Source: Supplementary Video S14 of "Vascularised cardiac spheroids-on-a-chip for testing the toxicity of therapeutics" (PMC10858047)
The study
The authors embed human cardiac spheroids (iPSC-derived cardiomyocytes, cardiac endothelial cells and cardiac fibroblasts, 4:2:1, about 3800 cells each) in fibrin gel in a microfluidic chip, together with HUVECs that form a vascular network, and use the model to test drugs for cardiac toxicity.

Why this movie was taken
It belongs to a set of three (before, 3 min after and 120 min after) recording a spheroid exposed to vandetanib, a tyrosine kinase inhibitor with known cardiac side effects. After 10 days on chip, 10 µM vandetanib in medium with 0.1% DMSO was added through the medium side channels. This is the 120 min recording. Spheroids were added together with the HUVECs, without added pericytes. Bright field, 10X objective, no fluorescent marker; single panel. The methods state 60 frames per second; whether the file keeps every frame is not stated. No clock or scale bar is visible. Beats were counted by eye from such videos.

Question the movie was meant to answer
Does the spheroid move 120 min after the drug was added, and if so, how often and how regularly?

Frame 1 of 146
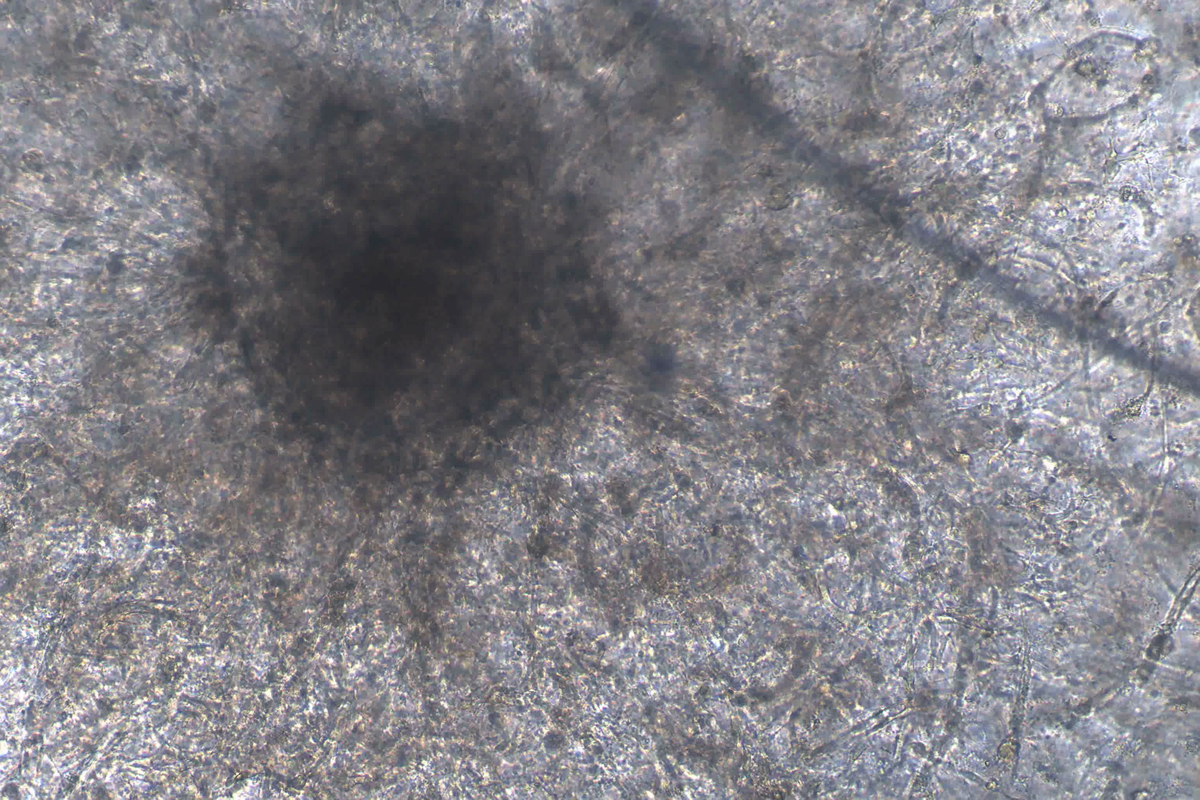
The spheroid is a small piece of engineered heart muscle, in which iPSC-derived cardiomyocytes are packed together with cardiac fibroblasts and endothelial cells, and HUVECs build a vessel network in the fibrin around it. Cardiomyocytes of this kind normally fire spontaneously. Each action potential lets calcium in, the sarcoplasmic reticulum releases more, and the myofilaments shorten; gap junctions spread the impulse so that the tissue twitches as a unit and tugs on the attached gel.

Vandetanib inhibits VEGFR2, EGFR and RET, and in other work it also blocks the hERG potassium current, which delays repolarisation. After 120 min, the recording asks whether the spheroid still beats, and how often and how regularly. Channel block could act within this time, whereas loss of vessels would probably take longer.

The spheroid is still a cohesive mass, thick enough to block most of the light, and its ragged margin grades into cell-dense gel with strands running outward, so its cells have probably invaded the fibrin during the ten days. Slender, elongated cells and vessel-like outlines persist farther away, probably HUVECs, although open lumens cannot be confirmed. The tissue has not visibly fallen apart, but intact shape does not establish viability, and one frame cannot separate a resting spheroid from a contracting or arrested one.

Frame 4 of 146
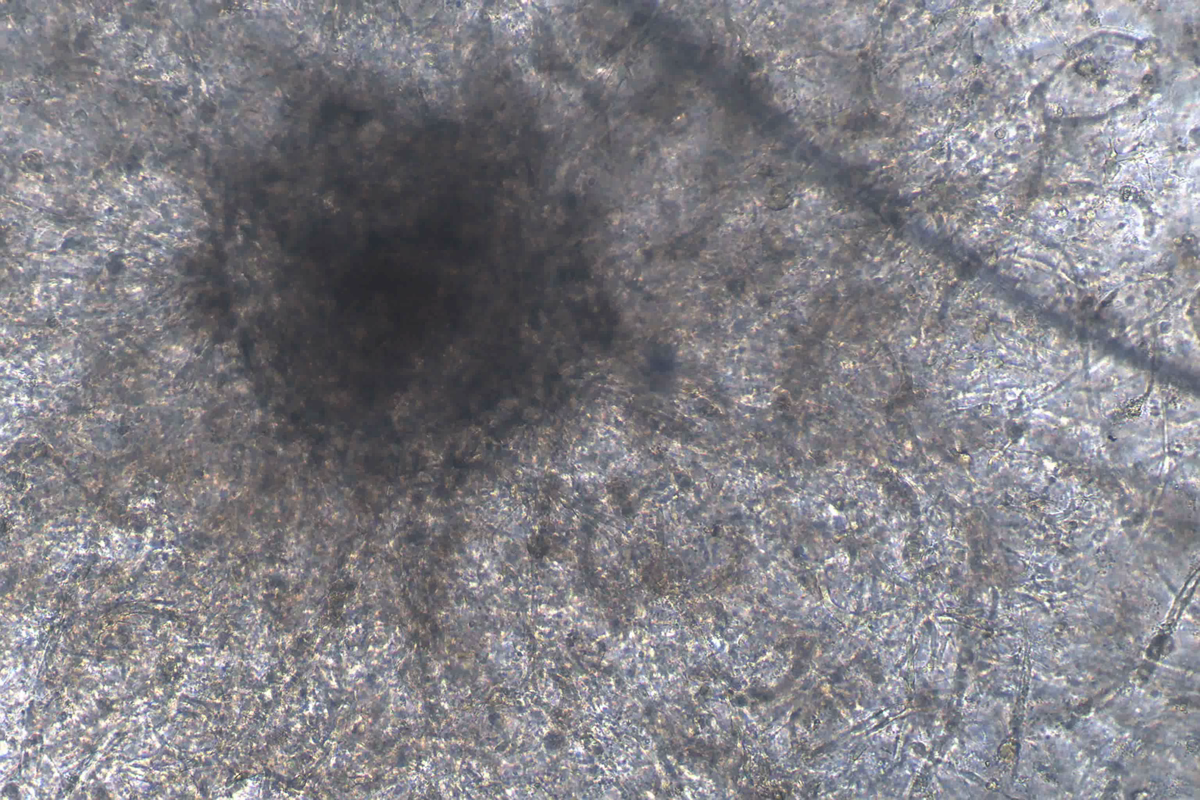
The spheroid is moving: it lets go of the fibrin slightly, as heart muscle does when a contraction eases. By frame 4 the strands below it, the clusters on its left border and the small dark body by its right flank have all shifted outward, away from its centre. The shift is tiny, about 0.1 to 0.2% of the spheroid's diameter, but it points outward on three sides at once, whereas a stage shift would carry everything the same way. Cardiomyocytes joined by gap junctions relax together as calcium is pumped back into the sarcoplasmic reticulum, and the stretched gel springs back.

The recording therefore probably opened partway through a beat. The first three images are identical and the movement appears only in the fourth, so the file repeats images and the real time covered is uncertain. One partial recoil shows that the tissue can still shorten 120 min after vandetanib, but gives no rate or rhythm.

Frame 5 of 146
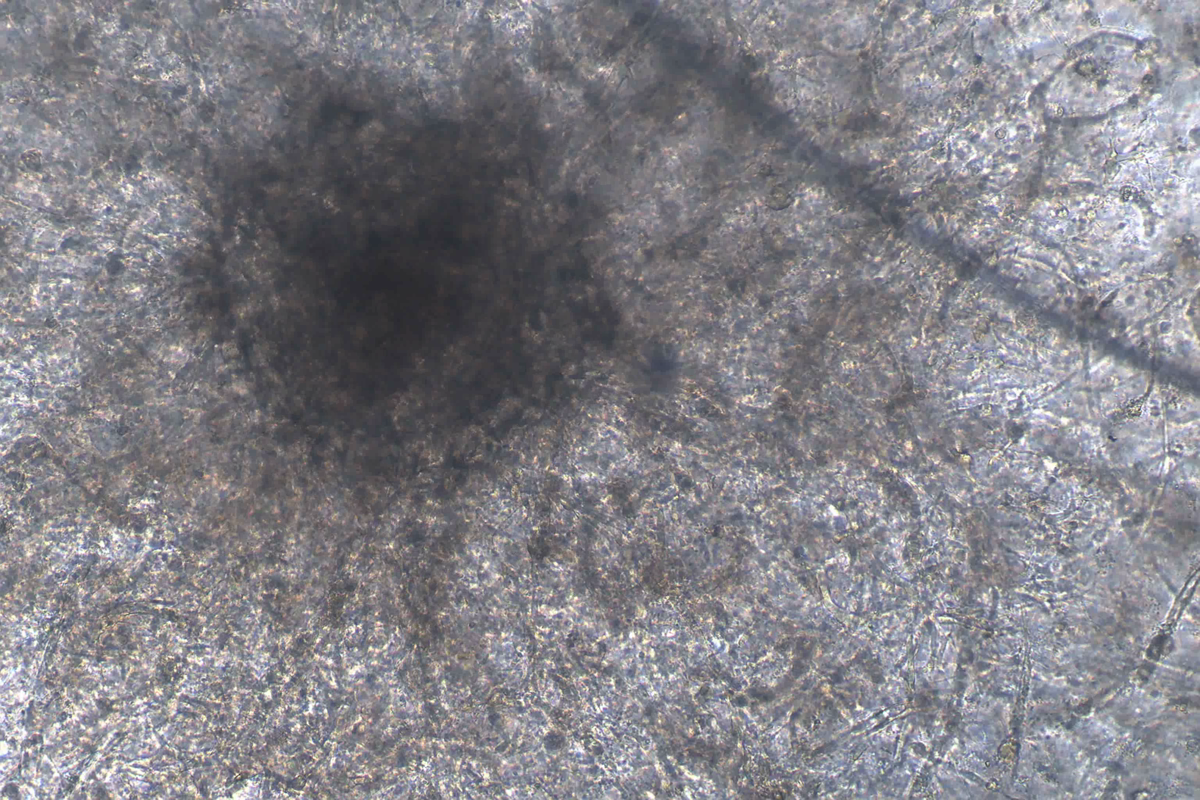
The spheroid relaxes quickly in this step. The left-border clusters move outward to one side, the small dark body by the right flank moves outward to the other, and the strands below move away from the lower edge, each by about 0.15 to 0.2% of the spheroid's diameter. Because the surrounding fibrin recoils from every side except perhaps the upper margin, the whole tissue is giving up tension, and the change in mottling comes at least partly from cells shifting with it. Falling calcium detaches the myosin heads, and the strained gel pulls the cells back to length.

If only 17 ms separated these two images, most of the remaining recoil would have happened in that time, which is very fast for human cardiomyocytes. The file has therefore probably dropped frames, so its images are farther apart than 60 per second implies. This step continues the easing that began just before; it is the end of one beat, so the rate cannot yet be read.

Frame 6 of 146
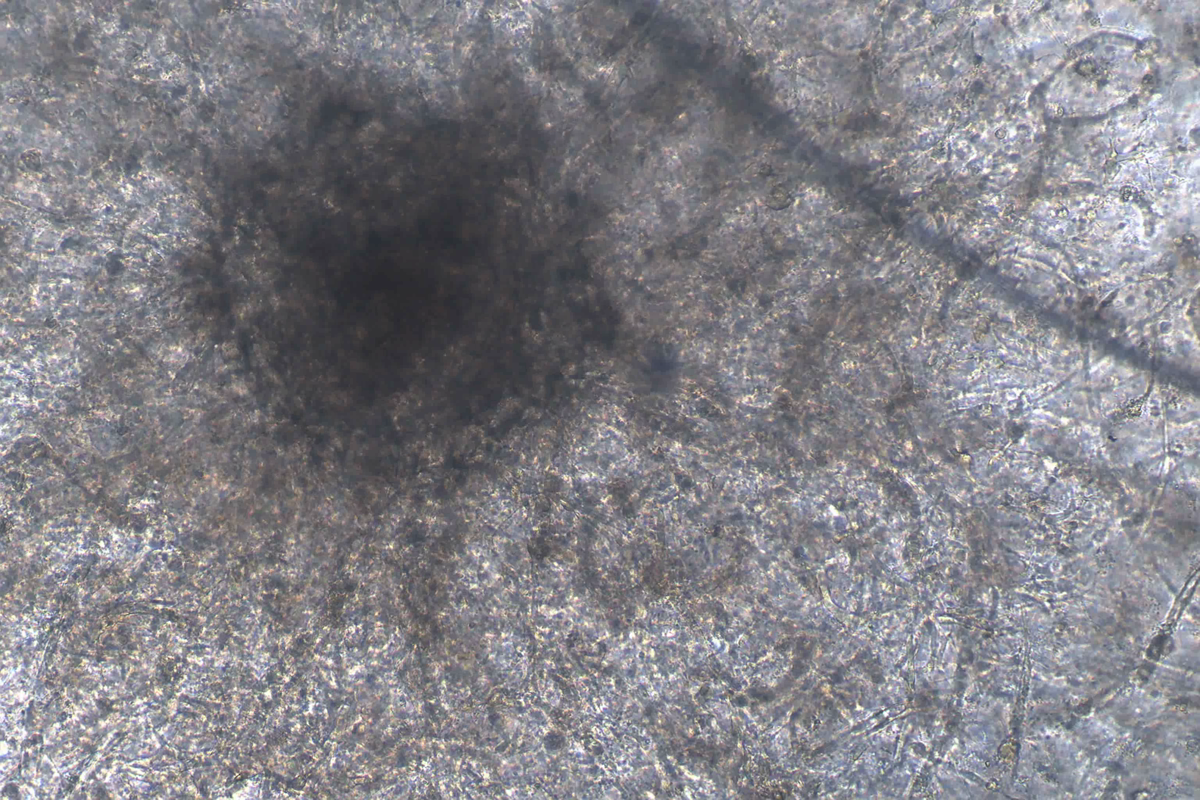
The spheroid completes its relaxation. The left-border clusters, the dark body by the right flank and the strands below move the last small distance outward, less than in the previous step. A fast recoil that slows as it finishes is how heart muscle normally returns to length, as calcium removal and the elastic gel bring the cells to rest.

From frame 3 to frame 6 the spheroid has gone from pulling on the fibrin to slack. At 60 frames per second that would take about 50 ms, shorter than the hundred milliseconds or more that iPSC-derived cardiomyocytes usually need to relax, so the true interval between images is probably longer. The cells now appear to be entering diastole. One relaxation shows contractile activity under vandetanib, but a second beat is needed before rate or rhythm can be judged.

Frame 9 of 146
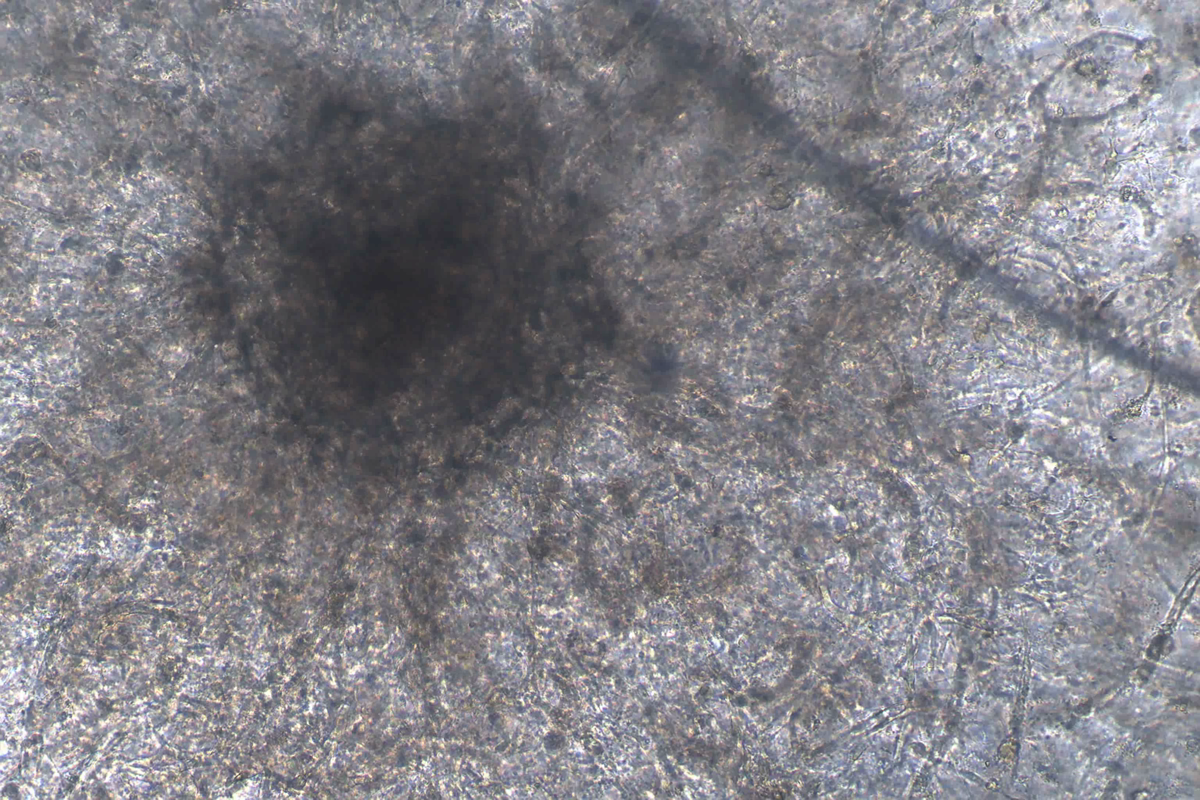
The spheroid rests between contractions. The left-border clusters, the dark body by the right flank and the surrounding fibrin hold their relaxed positions from frame 6 to frame 8, so the cardiomyocytes are in diastole, with calcium low and the myofilaments slack. The resting position is also the reference against which any later pull can be seen.

In frame 9 the strands below the spheroid shift inward by less than 0.1% of its diameter, with a fainter shift in the gel on its left. This is probably the first sign of another contraction, though a movement this small could also be image noise. The rest is short compared with a full beat, and it follows a complete relaxation, so it argues against arrest. If vandetanib were holding the cells in contracture, they would not have let go of the gel so fully.

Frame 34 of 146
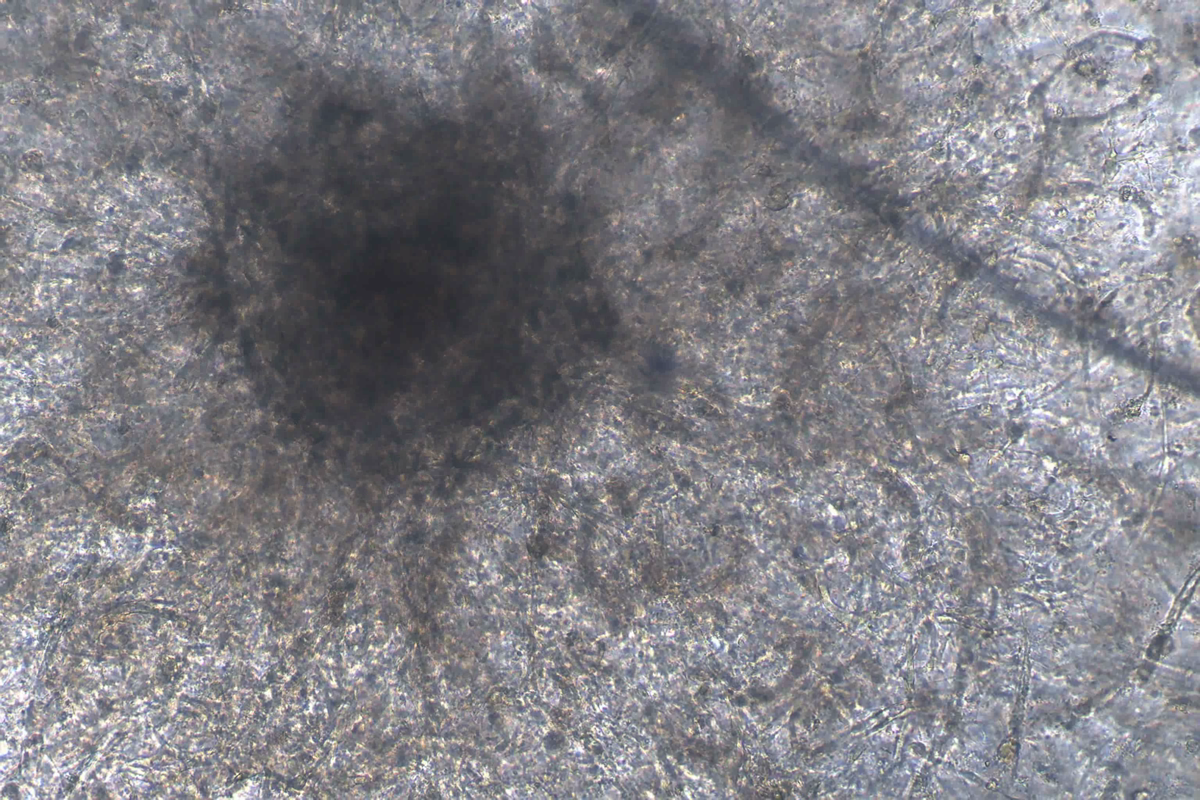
The spheroid beats repeatedly in this interval. It contracts at about frames 10, 19, 25 to 26 and 34, and relaxes fully between them. At each peak the left-border clusters and the small dark body by the right flank draw toward each other by just under 1% of the distance between them, while the strands below are pulled up toward the lower edge. The surrounding fibrin follows from all sides, most strongly near the margin. Such inward pull needs coupled cardiomyocytes shortening together; the gaps between cells that seem to close and open are this same movement, blurred by compression.

The peaks are about eight frames apart. At 60 frames per second that would be over 400 beats a minute, implausible for human cardiomyocytes, whereas cardiomyocyte-fibroblast spheroids of similar age beat around 120 a minute (PMC7033479). The file has probably dropped frames, so the rhythm can be read here but the absolute rate cannot.

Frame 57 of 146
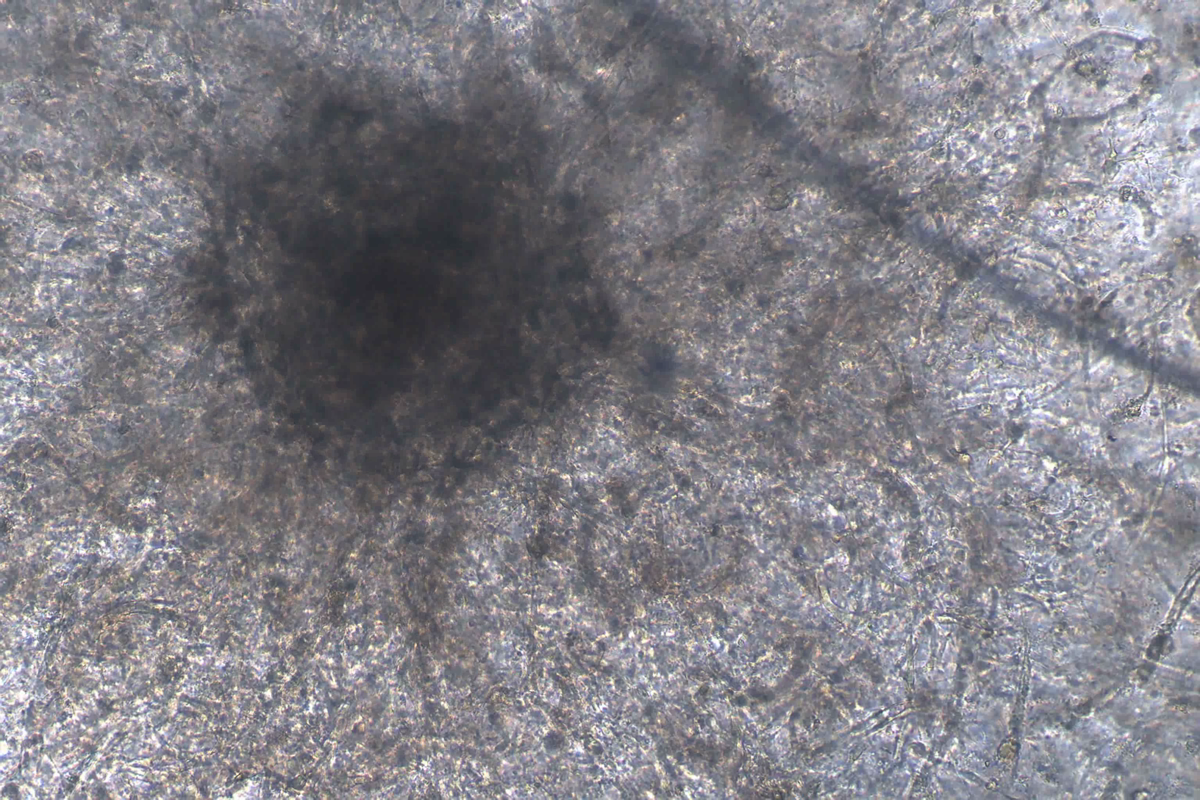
The spheroid keeps beating steadily. It relaxes from the contraction at frame 34, shortens again at about frames 42 and 49 to 50, and ends the interval at the peak of another at frame 57. Each time the left-border clusters, the dark body by the right flank and the lower strands move inward together and then recoil to their resting places. The spacing remains close to eight frames and no beat is skipped, so the cells that pace the tissue are firing regularly and the impulse reaches enough muscle to move the gel on every cycle.

The pull at frame 57 matches that at frame 34, so the myofilaments develop similar shortening from beat to beat. Between beats the gel returns to its resting position, which shows full relaxation and gives no sign of contracture. hERG block by vandetanib should lengthen the action potential; any such lengthening has not yet broken the rhythm or hindered relaxation here.

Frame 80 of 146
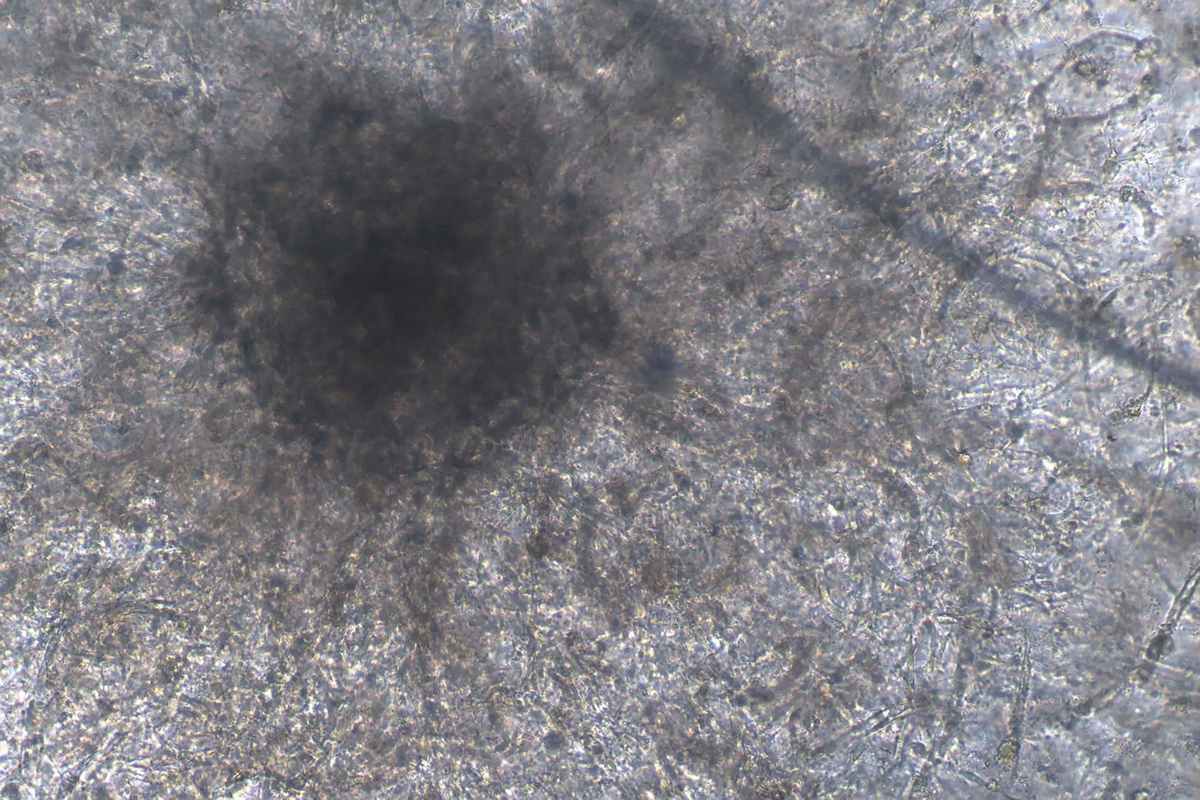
Three more contractions follow, at about frames 65, 73 and 80, with the same spacing of seven to eight frames. At frame 80 the left-border clusters and the small dark body by the right flank are again drawn toward the spheroid and the lower strands are pulled up, as far as at the earlier full peaks. The pull rises within one to three stored frames, falls over two or three, and is followed by a rest, so shortening and recoil together fill roughly half of each cycle.

A quick pull and a slower release are what calcium release and its slower removal would produce in cardiomyocytes. The file repeats some images and samples each beat coarsely, so a modest change in twitch duration under vandetanib could not be seen. Regular, unskipped beats of even size do argue against frank arrhythmia, such as pauses or paired beats, over this stretch.

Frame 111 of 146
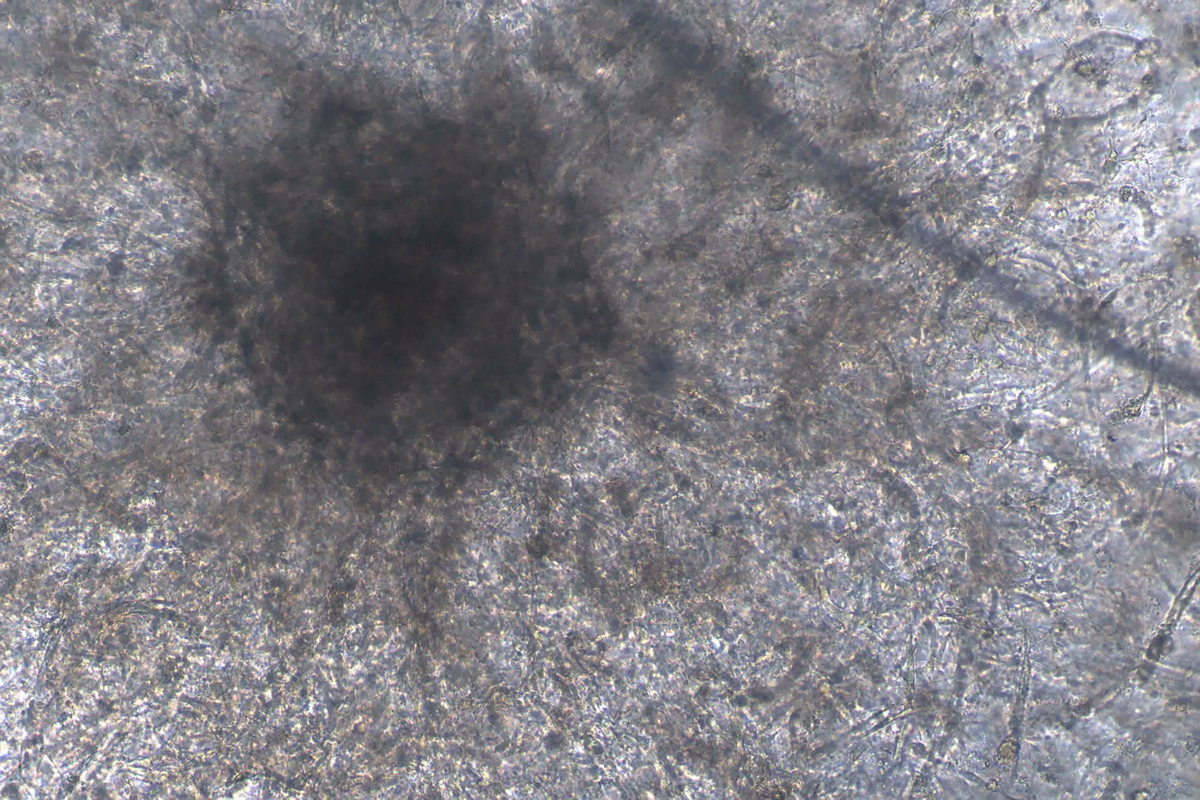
The spheroid contracts four more times, at about frames 88, 96, 103 to 105 and 111, still at the same pace. At frame 111 the left-border clusters and the dark body by the right flank are drawn inward as far as at the earlier full peaks, so the muscle has not visibly tired. The fibrin moves with it well beyond the margin: half a spheroid diameter out, the gel is still displaced about half as much or more as at the edge. The cells are therefore mechanically anchored to their surroundings, probably through the strands and invading cells around the margin, and they rhythmically strain the vessel-forming HUVECs nearby.

Between beats the spheroid returns to its resting size, so it is not tightening into a contracture. Vandetanib could be altering the action potential without changing this outward behaviour; bright field reports only the movement.

